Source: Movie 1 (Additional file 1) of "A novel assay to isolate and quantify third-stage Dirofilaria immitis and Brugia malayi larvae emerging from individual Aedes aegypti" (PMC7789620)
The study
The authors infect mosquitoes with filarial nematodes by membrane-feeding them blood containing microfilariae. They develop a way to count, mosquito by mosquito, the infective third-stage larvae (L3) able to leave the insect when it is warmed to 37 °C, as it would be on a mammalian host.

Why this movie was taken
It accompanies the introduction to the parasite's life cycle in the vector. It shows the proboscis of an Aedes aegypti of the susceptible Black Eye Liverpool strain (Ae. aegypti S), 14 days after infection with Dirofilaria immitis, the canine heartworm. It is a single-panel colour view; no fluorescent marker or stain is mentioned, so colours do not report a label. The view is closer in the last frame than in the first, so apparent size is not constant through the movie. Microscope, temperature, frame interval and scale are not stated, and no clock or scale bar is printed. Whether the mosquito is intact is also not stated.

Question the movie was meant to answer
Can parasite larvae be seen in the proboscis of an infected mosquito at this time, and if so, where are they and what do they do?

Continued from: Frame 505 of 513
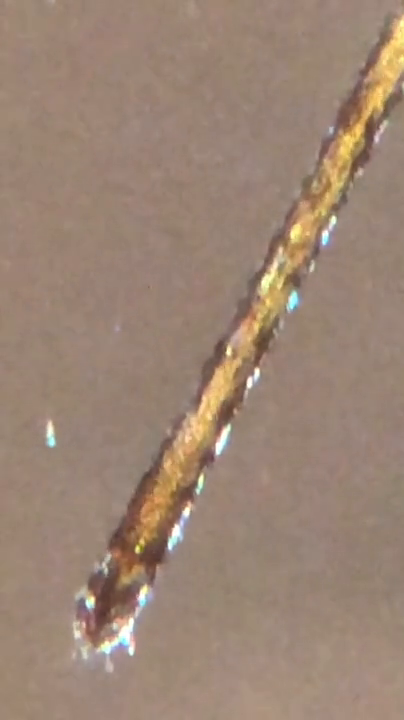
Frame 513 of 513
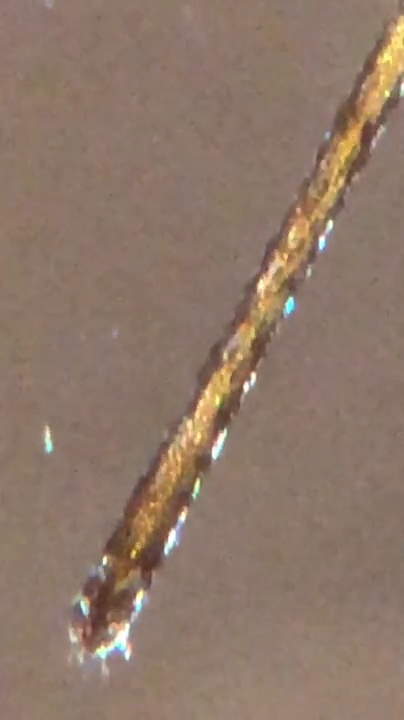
The contents of the labium are still shifting as the movie ends, in keeping with a larva flexing in place, and nothing leaves. Just behind the labella, the warmer-toned patch fades within a frame or so, and the broad dull area becomes a narrower lengthwise streak with oblique grain beside it. In the middle shaft, the bright and dark patches also rearrange, while the flanking scales and most edge glints keep their order. A worm bending in the haemolymph would probably redirect light this way. A glint on one shoulder of the labellar joint brightens in the last frames, so slight changes of lighting or surface angle still contribute.

The labella stay closed, with no worm or droplet. The movie therefore supports larval activity inside the labium from the first frames onward, with a short advance toward the labella and a partial retreat along the way, but without a traceable worm, net migration or emergence. With no host cue documented, the lack of exit doesn't show that a larva couldn't leave.

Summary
The labium is a scaly, haemolymph-filled extension of the mosquito's body cavity. From other work, *D. immitis* L3 leave the Malpighian tubules and travel to the head and proboscis (PMC4382832), then leave when the labial tip ruptures during biting (PMC10141906).

The labium stayed straight and the labella closed throughout. From the first frames, light and dark grain beneath the translucent cuticle changed two to three times as much as equally contrasted scales and labellar surface around it. This held all along the shaft beyond the palps, while the strip between the palps stayed steadier. Most of the change was back-and-forth. The exceptions were an advance of a bright patch toward the labella, mainly in frames 270–300, from nearly two shaft widths short of the labellar joint to about one; a slight headward retreat in the same stretch around frames 362–376; and another around frames 455–478, when contents nearer the head moved the opposite way. One or more larvae flexing in place would probably explain all this. The changes look largest in frames 415–513, but that is also the closest view, so activity need not have increased. No worm migrated out or emerged. Without a frame interval, I can't give speeds.

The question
The movie answers the question largely. Larvae are very probably present inside the labium, from just beyond the palps to the labella, where the contents shift behind a wall that holds its shape. Frames 415–513 show this best to the eye, and frames 270–300 give the clearest directed movement. I couldn't trace a complete body, head or tail, so neither identity nor number is established. Reflection, focus and compression add some flicker, and a few changes, such as the softening around frames 86 and 321–336, are focus alone. If larvae are responsible, they flex back and forth, sometimes approaching the exit, without lasting advance. On emergence the movie is clearer: the labella remain closed, with no worm or droplet outside the tip through frame 513.

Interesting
1. The contents approach the labella and later draw back, rather than leaving. Larvae may probe the exit repeatedly while waiting for a host cue. I am fairly confident in the advance, moderately in the smaller retreats, and less so in this meaning. Film the same proboscis before and during warming to 37 °C, with uninfected controls, and track displacement against the scales.

2. The whole shaft beyond the palps, about three quarters of the proboscis, changes during the same periods. L3 are about a millimetre long (PMC5319011). If the proboscis is about twice that, which I am assuming, one larva would not fill the active stretch, so several may share the labium. My confidence is low, since no scale is given. Higher-magnification transmitted-light imaging, followed by dissection and counting, would settle it.

3. The labium shows no visible bulge or bend, and the labella no response, while its contents shift. Its cuticle may be stiff enough to contain larvae without obvious deformation; the mosquito may also be immobilised or dead. I am fairly sure of the lack of deformation, unsure of its cause. Compare labial width with larval count in infected and uninfected mosquitoes, and test labellar responses to sugar or touch in live ones.

